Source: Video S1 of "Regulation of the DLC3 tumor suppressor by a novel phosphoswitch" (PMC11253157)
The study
DLC3 (deleted in liver cancer 3) is a GTPase-activating protein that switches off Rho GTPases, which control the actin cytoskeleton. Earlier work placed it at the plasma membrane and on endomembranes. The authors study how its binding to membranes is regulated, using in vitro assays and imaging of cultured human MCF7 breast cancer cells.

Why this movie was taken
To follow where the protein is over time in living cells. Stable MCF7 cells carry wild-type DLC3 fused to GFP (label "GFP-DLC3 WT"), with expression induced by doxycycline for 24 h before live imaging on a spinning disk confocal microscope. It is a single panel in greyscale, where brighter means more GFP-DLC3; no other marker is shown. The movie follows one representative cell division; parts of other cells are visible at the edges. The printed clock is hh:mm and runs from 00:00 to 01:25 over 18 frames, so about 5 min per frame. Scale bar 10 µm.

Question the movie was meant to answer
Where in the cell is GFP-DLC3 during division, and does its distribution change over time?

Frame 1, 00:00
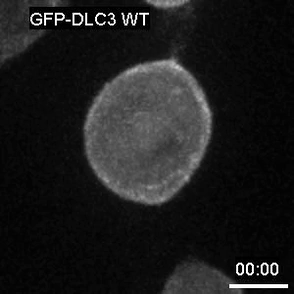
The system is a human MCF7 cell that appears to be in mitosis, and the protein being followed is DLC3. Rho GTPases, especially RhoA, cycle between an active GTP-bound and an inactive GDP-bound form; active RhoA drives formin-based actin assembly and myosin II contraction. DLC3, as a GAP, speeds GTP hydrolysis and so ends the signal, but only where it can reach Rho on a membrane. In dividing animal cells, Rho activity stiffens the cortex for rounding, then concentrates at the equator to build the contractile ring, so where a RhoGAP sits matters. The movie asks whether DLC3 moves during this sequence; it reports location, not Rho activity.

The cell is now rounded, about 21 by 25 µm, with no outlined nucleus and no furrow, fitting a stage before furrowing. Two diffuse zones about 10 µm apart hold less GFP-DLC3, one of them only faintly, and the cytoplasm between them is brighter. They are probably the two separating chromosome sets, which would make this anaphase, though there is no DNA marker. DLC3 lines nearly the whole periphery at only about 1.4 times the interior level, so a substantial pool lies in the cytoplasm, either soluble or on fine endomembranes. A short inner arc beneath one side of the cortex may be internal membrane or folded surface. The hazy tether at one edge is probably a retraction fibre or a remaining contact with its neighbour.

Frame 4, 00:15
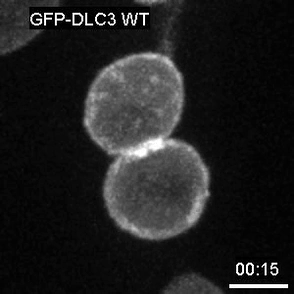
The cell's furrow has ingressed most of the way, and DLC3 has concentrated at the site where the daughters separate. A furrow had cut deeply between two lobes by 00:05, which supports anaphase at 00:00. At 00:05, two intense DLC3 foci sit about 9 µm apart along the division plane; by 00:15 they have converged to about 3 µm. That fits a closing ring seen in cross-section, its constriction slowing as it narrows. One focus lies at the open notch, but the other lies about 4 to 5 µm inside it, with the daughters' surfaces already pressed together beyond it.

That pressed contact is a useful comparison: two cortices lie side by side there, yet it is only about half as bright as the foci. DLC3 is therefore probably enriched at the ring itself, though local folding could still add signal. RhoA drives ring contraction in other animal cells, so DLC3 is well placed to limit or recycle active Rho there, though this movie cannot show its activity.

DLC3 also stands out more along the daughters' outer cortex, from about 1.4 times the interior level at 00:00 to 1.7 times at 00:15, mostly because the interior dims at first. DLC3 may be moving from cytoplasm to membrane as mitosis ends, although the smaller, thinner lobes could contribute. Small puncta in one daughter are probably endomembranes. Without a midbody marker, abscission cannot be judged.

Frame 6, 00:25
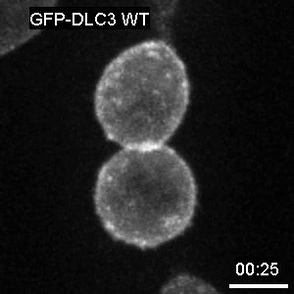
The daughters appear to have finished most of their furrow ingression, and DLC3's two foci merge into a single band between them: nearly joined at 00:20 and no longer separable by 00:25. This fits a ring compacting toward an intercellular bridge.

The DLC3-rich zone has shrunk to about half its area since 00:15 and its brightest part is somewhat dimmer, while the outer cortex stays as bright, so bleaching is an unlikely cause. Most of the loss is in area: the band that remains is still nearly as bright on average as before. DLC3 and membrane may therefore be leaving together as the ring closes, or part of the bridge may be drifting out of the optical section. The daughters' contact narrows from roughly 10 to 8 µm, suggesting that they stay rounded and tense and have not yet spread against each other.

DLC3 also becomes patchier along the cortex, and puncta and a granular cluster now appear in the daughter that looked smooth. These are probably endomembranes, perhaps reorganising at mitotic exit. The dim centre of that daughter may be chromatin or a re-forming nucleus, but it has no clear boundary.

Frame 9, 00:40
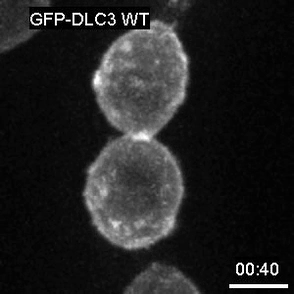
The daughters are still joined by a narrowing waist that stays rich in DLC3. Their contact shrinks slowly from about 7 to 5 µm, and the DLC3 band shortens from roughly 4.5 to 3 µm while remaining brighter than most of the outer cortex. This persistence weakens the earlier suggestion that DLC3 is leaving the division site. DLC3 may help lower Rho activity as the ring gives way to a stable bridge, but stacked membranes could add signal. Both daughters lengthen slightly along the division axis, perhaps as rounding tension begins to relax.

DLC3-positive clusters become more prominent in the cytoplasm, notably around the side of one daughter's dim central region facing away from the bridge. That region is probably the re-forming nucleus, and the clusters could be endosomes or other membranes gathering near the centrosome. The other daughter's bright cortical spot at 00:40 may be a membrane fold or small protrusion; its persistence is not yet known.

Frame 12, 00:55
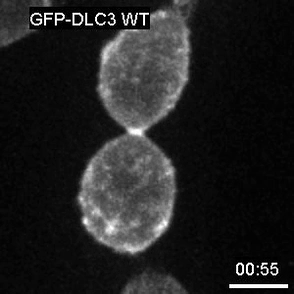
The daughters are pulling out the connection between them into a short, narrow neck, and DLC3 stays concentrated there. The neck narrows from about 5 to 3 µm, while the DLC3 band remains about 3 µm long and comes to span it, still about as bright as at 00:40. The pair lengthens from roughly 39 to 41 µm, and both daughters taper toward the neck, so they are probably starting to move apart. In other cells actin filaments have to be cleared from the bridge before abscission, yet myosin II contractility also helps to thin it (PMC9730121), so Rho probably has to be tuned rather than simply switched off. DLC3 could contribute to that, but neither Rho activity nor a cut is visible.

In one daughter, DLC3 clusters persist on the side away from the bridge and change shape between frames, and thin lines appear separately beneath the opposite flank at 00:50 and are gone by 00:55. This suits mobile, partly tubular endomembranes, possibly endosomes. The dim centre becomes mottled and still lacks a rim, which makes the earlier nuclear reading less secure, although a focus shift could explain it. The other daughter's bright cortical spot fades by 00:50, so it was transient.

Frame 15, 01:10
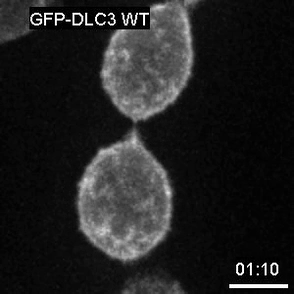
The daughters have drawn their connection out into a thin intercellular bridge, and DLC3 no longer stands out there. Up to 01:05 the neck stays short, about 3 µm wide and rich in DLC3; by 01:10 it is a dim thread well under 1 µm wide over roughly 1.5 µm, close to one daughter. The other daughter's cortex is pulled into a cone about 3 µm tall with moderate DLC3 signal, suggesting that the bridge is under tension as the cells pull apart. The pull probably comes from the far sides: at 01:00 each daughter draws its outer pole into a corner toward a neighbouring cell, one beside a briefly bright strand, possibly the neighbour's process.

The neck holds near 3 µm at 01:00 and 01:05, then collapses within one 5 min step, so stretching may thin it as much as ring closure does. DLC3 may have dispersed along the stretched membrane or left the site as the ring's remnants matured. However, a thread this thin contains little membrane and could lie partly outside the optical section, so the dimming does not prove release. A faint link remains, so abscission is not shown.

DLC3 clusters persist opposite the bridge in one daughter, and irregular puncta become clearer in its sister, probably endomembranes. DLC3 still lines both cortices.

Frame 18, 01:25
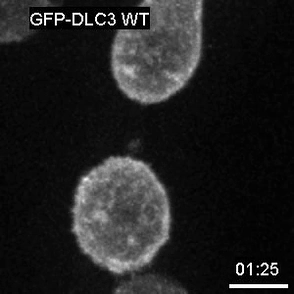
The daughters separate at last as far as this section shows. At 01:15 a very faint strand still crosses the space between them, and by 01:20 it is gone. Their rounded cortices draw apart steadily, by about 5 µm in 15 min, to a gap of about 9 µm at 01:25; at this sampling no sudden recoil marks the break. The cone shrinks to a stub and both facing ends round up. This fits abscission, but a thin bridge outside the focal plane would look similar. A pulled bridge can also tear: in fibroblasts kept from adhering and then allowed to attach, stretching ruptured it without ESCRT (PMC5823655).

The DLC3-positive stub stays on one daughter near the old division site, so the link gave way nearer the sister. It dims while its daughter retracts and is left by 01:25 as a faint fragment just off that cell. It may be a midbody remnant or bridge membrane, though no marker confirms this.

DLC3 forms one bright spot at the base of the stub at 01:15, gone by 01:20, and builds no lasting patch on the newly rounded ends. Its strong enrichment was therefore tied to the furrow and early bridge, while the cortical pool persisted throughout. The clusters that lay opposite the bridge now sit more to the side, and brighter ones appear in the sister's bridge-facing half, probably endomembranes repositioning after division.

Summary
DLC3 can switch off Rho only where it meets Rho on membranes, so its location limits where it can act. At 00:00 a rounded, probably anaphase MCF7 cell carries DLC3 around its cortex and diffusely in its cytoplasm. By 00:05 the furrow has cut in deeply and DLC3 forms two intense foci there. These converge by 00:15 and merge into one band by 00:25, as expected for a closing contractile ring, while the outer cortex gains contrast over the interior (from about 1.4 to 1.7 times). The band shrinks with the connection but stays bright as the neck narrows from about 8 µm at 00:25 to 3 µm at 01:05. By 01:10 only a dim thread links them. It is barely visible at 01:15 and gone from this section by 01:20; by 01:25 the daughters lie about 9 µm apart with rounded ends, which fits abscission without proving it. The cortical pool persists throughout, while DLC3-positive clusters, probably endomembranes, become prominent after furrowing. DLC3 may help lower Rho activity as the ring matures into a bridge, but this movie does not measure Rho. In one companion recording of a control cell, an active-Rho biosensor is strong at the furrow, flares at the contact 15 min later and is no longer bright 5 min after that; DLC3 stays at the neck here for about an hour.

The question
GFP-DLC3 occupies the cortex, the cytoplasm and, after furrowing, internal clusters, and its distribution clearly changes. It concentrates at the furrow (00:05 to 00:15), stays at the closing neck (00:25, 00:40, until 01:05), no longer stands out on the thread (01:10), and forms no lasting patch on the separated ends (01:25). The movie answers the localisation question clearly at the whole-cell level for this one cell. Stacked membranes alone are an unlikely explanation for the furrow signal, because the daughters' pressed cortices at 00:05 are only about half as bright as the foci; for the later neck this is less certain. In a companion recording, a DLC3 mutant lacking its polybasic region (K725E ΔPBR) stays diffuse through cytokinesis, which suggests that the region is needed for recruitment. What the pools are is answered only partly: plasma membrane, endosome and midbody markers are missing, and a single section and induced expression limit the conclusion.

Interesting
1. DLC3 clusters are scarce at 00:00 but prominent by 00:40. DLC3 may return to endomembranes at mitotic exit, or dispersed vesicles carrying it may regroup; the Golgi, where DLC3 restrains RhoA in HeLa cells (PMC6070338), is one candidate. The change is fairly certain, its cause is not. Co-imaging Rab and Golgi markers, with phosphosite or membrane-binding mutants, would separate these.

2. DLC3 loses its prominence at the bridge between 01:05 and 01:10, some 10 min before the last strand is gone. Release could allow or follow bridge maturation, but thinning or focus may explain it. Confidence is low. Z-stacks with a membrane dye, a midbody marker and a Rho biosensor would test it, and depletion would show whether DLC3 affects abscission timing.

3. The link is lost about 75 min after furrowing, nearer one daughter, leaving a faint DLC3-positive fragment beside the other at 01:25. A tubulin-filled bridge in a companion cell carrying the K725E mutant lasts more than 1 h 40 min, so this break is early by comparison. It could be abscission, tearing under traction (PMC5823655) or a bridge leaving the section. The fragment could be a midbody remnant or torn membrane. Confidence is low to moderate. Labelling tubulin, MKLP1 or CEP55 and ESCRT-III in three dimensions would tell these apart.

